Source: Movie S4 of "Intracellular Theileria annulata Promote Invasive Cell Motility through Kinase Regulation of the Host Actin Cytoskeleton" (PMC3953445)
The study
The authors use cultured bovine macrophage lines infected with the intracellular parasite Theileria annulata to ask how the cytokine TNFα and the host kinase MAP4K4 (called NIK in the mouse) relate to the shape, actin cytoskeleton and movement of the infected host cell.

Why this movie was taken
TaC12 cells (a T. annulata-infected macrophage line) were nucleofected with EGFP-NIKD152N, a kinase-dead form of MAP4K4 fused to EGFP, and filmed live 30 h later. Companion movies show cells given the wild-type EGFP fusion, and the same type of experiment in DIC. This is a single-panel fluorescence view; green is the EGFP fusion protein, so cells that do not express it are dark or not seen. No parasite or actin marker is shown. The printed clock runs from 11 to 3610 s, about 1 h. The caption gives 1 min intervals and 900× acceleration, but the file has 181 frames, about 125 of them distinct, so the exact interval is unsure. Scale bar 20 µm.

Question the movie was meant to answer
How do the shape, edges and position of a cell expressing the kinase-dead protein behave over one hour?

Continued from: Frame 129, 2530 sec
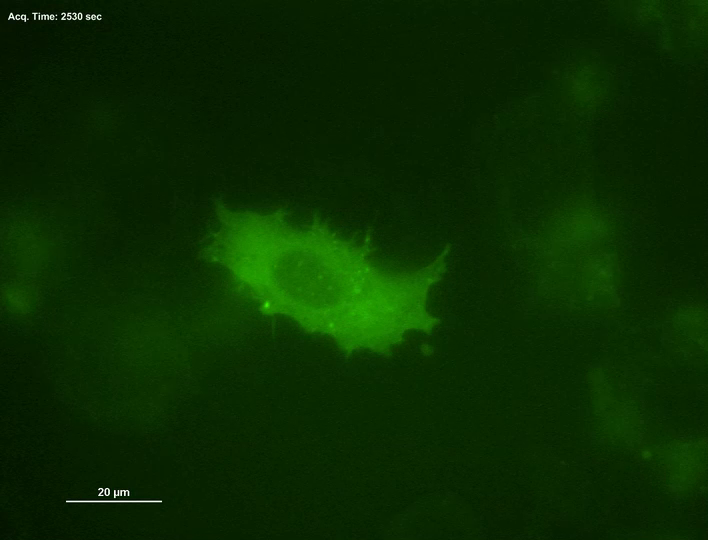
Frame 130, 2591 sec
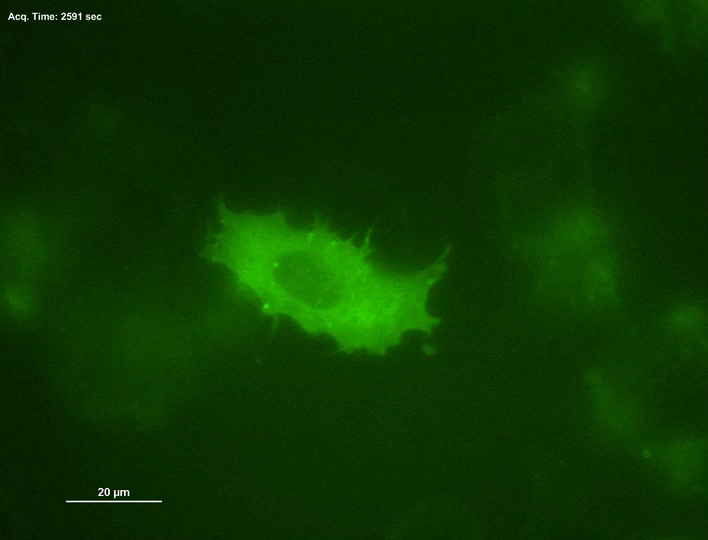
The cell swings its newest process without lengthening it, while its nucleus, main corners and lower lobe stay in place. The process below the nucleus turns about 20° toward the nucleus-side corner but stays roughly 6 µm long, with its outer third fainter. A swing without withdrawal of the edge fits a filopodium that has stopped elongating and is not firmly held at its end; a taut retraction fibre should keep its line. A faint speck lies about 4 µm beyond the tip with nothing joining them, and in DIC it is one of the particles drifting through the medium. The bright focus beside the base shrinks and the margin under it pulls in slightly, so the process does not seem to need a persistent focus there.

The lower flank returns to scalloped arcs, and the far end of the comb resolves into forked spikes, one with a fine curved extension. Part of that detail is probably focus, since the puncta beside the nucleus fade while others appear at its upper pole. The cell and background brighten together, so EGFP-NIKD152N need not have risen.

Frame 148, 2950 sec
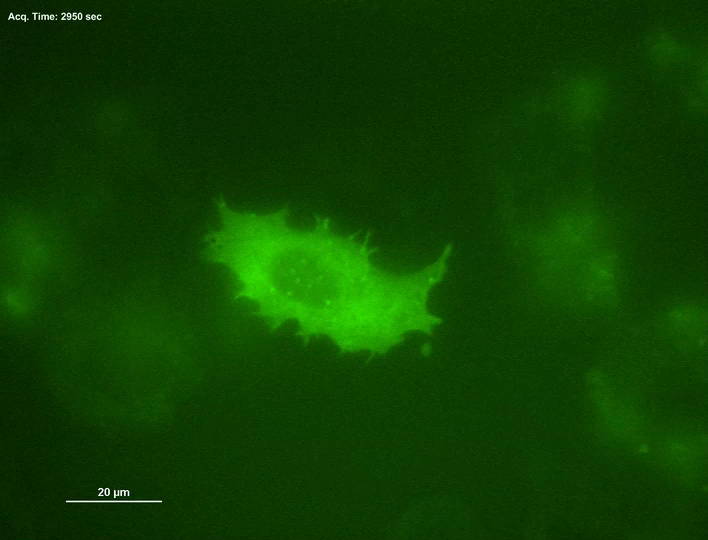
The cell takes back its newest process and lets a broader margin replace it, while its nucleus and main corners stay in place. The process below the nucleus is still about 6 µm long at 2650 s, is forked and about 5 µm by 2710 s, and is a stub of about 4 µm by 2771 s. Further short spikes then appear beside it, and cytoplasm widens around its former base. By 2950 s the points of that flank reach about 3 µm farther out and the arcs between them have gained about 1 µm or less. A filopodium probably lost its actin support while short branched protrusions spread beside it; a whole-flank withdrawal would have moved this edge inward. The bright focus at the base is also gone.

On the upper edge, the forked spikes lose their long extension, while a smooth arc deepens between the upper spike and a sharper point, consistent with tension between held contacts. EGFP-NIKD152N puncta come and go over the nucleus from minute to minute, so focus explains them better than nuclear entry.

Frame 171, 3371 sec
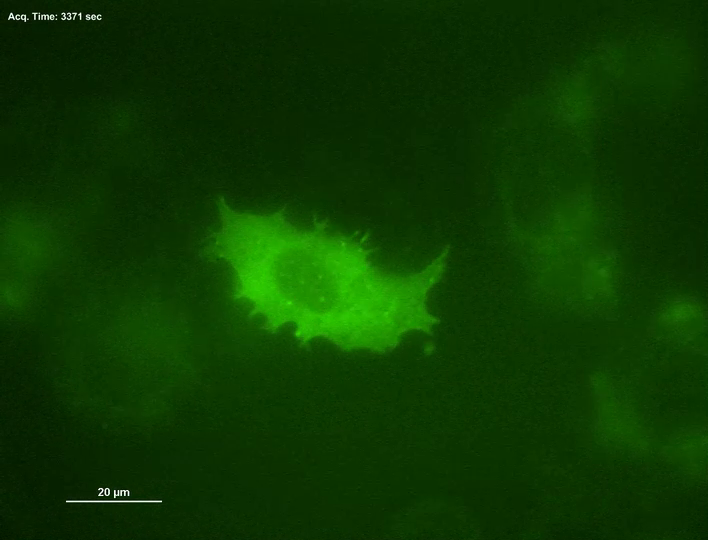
The cell consolidates the broader flank it gained below the nucleus, filling in between its outer points, while the nucleus and main corners stay put over these seven minutes. Those points barely move, but most of the edge between them advances by about another 0.5-2 µm, and from about 3130 s its ragged outline settles into rounded scallops. Cytoplasm briefly bridges one gap at 3070 s and then reopens it as a deep arc. Local actin-driven filling probably outweighs contraction here, while cortical tension between persisting adhesions rounds what remains. The arc beside the small sphere also looks rounder by the end, and the lower lobe loses its thin spike.

A bright focus flashes at the lobe's edge at 3070 s, and another marks a flank point from 3251 s, weaker by 3371 s. Neither is followed by a fine process, so a link between foci and new processes weakens further. They may be EGFP-NIKD152N clusters, vesicles, folded edge or captured particles.

The comb forks and then thins, but remains rooted in the same stretch of edge.

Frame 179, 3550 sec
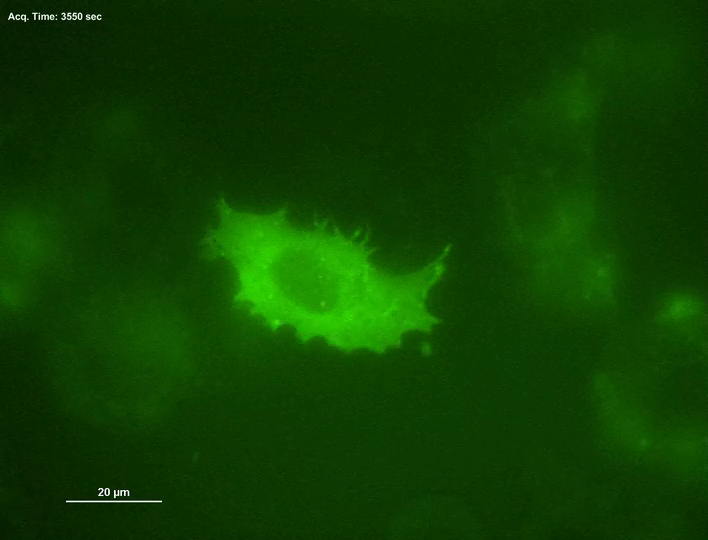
The cell nears the end of the hour still turning over its edge without travelling: the nucleus, upper corner spike and far corner tips hold their places over these three minutes. Below the nucleus, the deepest rounded arc opens into a shallower one between held points, while the lower lobe, fairly smooth at 3371 s, sharpens and then divides into regular scallops. Tension is probably being redistributed among persisting contacts rather than rising everywhere.

The flank focus brightens at 3430 s, fades by 3490 s, and by 3550 s another marks an edge point about 5 µm closer to the nucleus-side corner. No path joins them, so EGFP-NIKD152N may have clustered at a new site, or a vesicle or particle may have moved. No process follows either focus.

The comb regains finer, forked spikes on the same stretch of edge. Puncta over the nucleus thin out to a few, which focus could explain. Altogether, local protrusion and retraction in these minutes have not displaced the cell.

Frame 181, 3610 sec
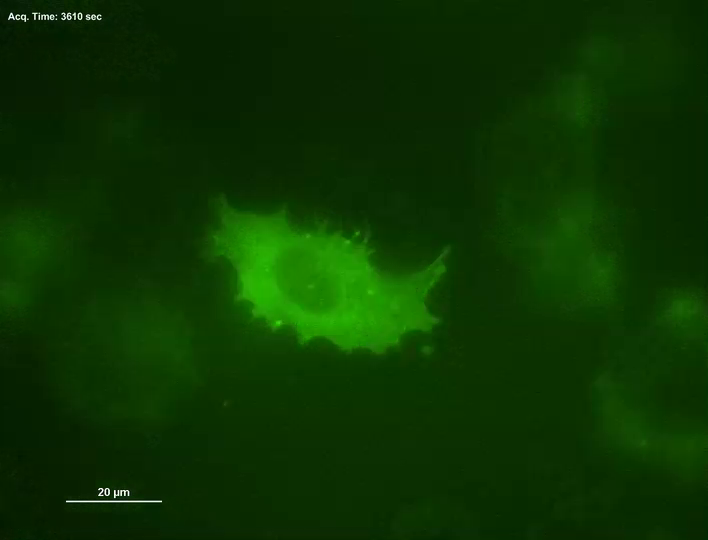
The cell ends the hour still reworking its edge around an attached body: over this last minute the nucleus, main corners and flank points hold position. The lower lobe's scallops become a little shallower, while the arcs on either side of it stay rounded, so tension probably eases between some contacts and persists between others. The upper far corner remains the thin strand it has been for many minutes, its tip still in place, consistent with a lasting anchor beside the adjoining cell.

The flank focus remains at the same edge point and brightens, without a process forming. Bright EGFP-NIKD152N puncta stand out along the base of the comb and beside the nucleus, but this last image is heavily smoothed by compression, so neither their appearance nor the loss of fine spikes can be read as a change in the cell.

Over the hour the flank near the nucleus spreads and the upper margin draws back from the adjoining cell, shifting the centre of the cell by only 3-4 µm. It protrudes and retracts continually but does not travel. One cell cannot show that the kinase-dead protein causes this.

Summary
This Theileria-transformed macrophage remodels its edge for an hour while staying attached among its neighbours. Actin probably drives small local protrusions, contractile cortex pulls the margin into arcs, and scattered adhesions hold the points between them; none of these is labelled. EGFP-NIKD152N fills the cytoplasm, is weaker over the nucleus, and forms some puncta. The companion DIC view of the same field (Movie S3) shows a cell against the upper margin, a rounded cell on the nucleus-side flank, and a 4 µm sphere beside the lower far corner.

At 11 s the cell is spread and fringed with spikes. Its lower margin shifts between jagged and arched from minute to minute, mostly by less than 1 µm. The lower far corner repeatedly touches the sphere with a stalk (311-431 s and 1631-1871 s) and lets go. A fine process emerges below the nucleus around 2410 s, reaches about 6 µm by 2530 s, swings, and is a stub by 2771 s; that flank then spreads outward.

Slower changes accumulate. The flank below the nucleus-side corner advances 3-7 µm, mostly in the first half hour, while the upper margin near the far corner withdraws about 5 µm from the adjoining cell, leaving that corner as a thin strand. The outline area grows by about 10%.

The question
The cell keeps a spread, angular shape, its edges remain active, and its position hardly changes. The far corner tip stays fixed, the nucleus shifts about 2.5-4 µm, and the centre of the cell moves about 3.5 µm toward the nucleus-side flank. Protrusion there and withdrawal opposite give a slight net bias, but no broad front or released rear. Lost edge activity is therefore not why this cell stays put.

In the companion fluorescence movie (S2), one cell expressing the wild-type fusion travels about 26 µm in the first 40 min and 32 µm in 50 min. The contrast fits a need for MAP4K4 activity in coordinating travel, and in carcinoma cells loss of MAP4K4 function stabilises focal adhesions (PMC10300198). It is one cell each, though, and most neighbours without obvious EGFP in the D152N field also stay in place. Crowding or ordinary variation could explain the difference, and without EGFP-only cells and repeats the cause remains open.

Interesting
Local protrusion and slow spreading continue, yet the anchored far corner never releases. Stabilised adhesions or contact with the adjoining cell could hold it. Confidence is moderate for the fixed corner and low for the cause. Film paxillin and moesin reporters in isolated and touching cells, with wild-type, kinase-dead and EGFP-only expression.

The lower margin fluctuates between jagged and arched, but its roughness shows no regular minute-by-minute rhythm; it is most scalloped from about 2830 s. This could reflect irregular pulses of cortical contractility. Film myosin light chain at 5-10 s intervals, with and without a ROCK inhibitor.

Bright foci appear at edge points (from 490, 1631, 2230, 3070, 3251 and 3550 s). The first followed withdrawal of a stalk and coincided with folded edge in DIC, so packed cytoplasm is likely there; for the others clusters, vesicles or particles remain possible. Only two preceded a process. TIRF with membrane and adhesion markers, plus EGFP alone, would distinguish these.

The nucleus changes from a broad oval at 11 s to a tilted one by 851 s. Cytoskeletal tension or pressure from the schizont could do this. Confidence is moderate, since focus contributes. Use confocal stacks with nuclear and schizont-surface markers, then relax actomyosin or depolymerise microtubules.

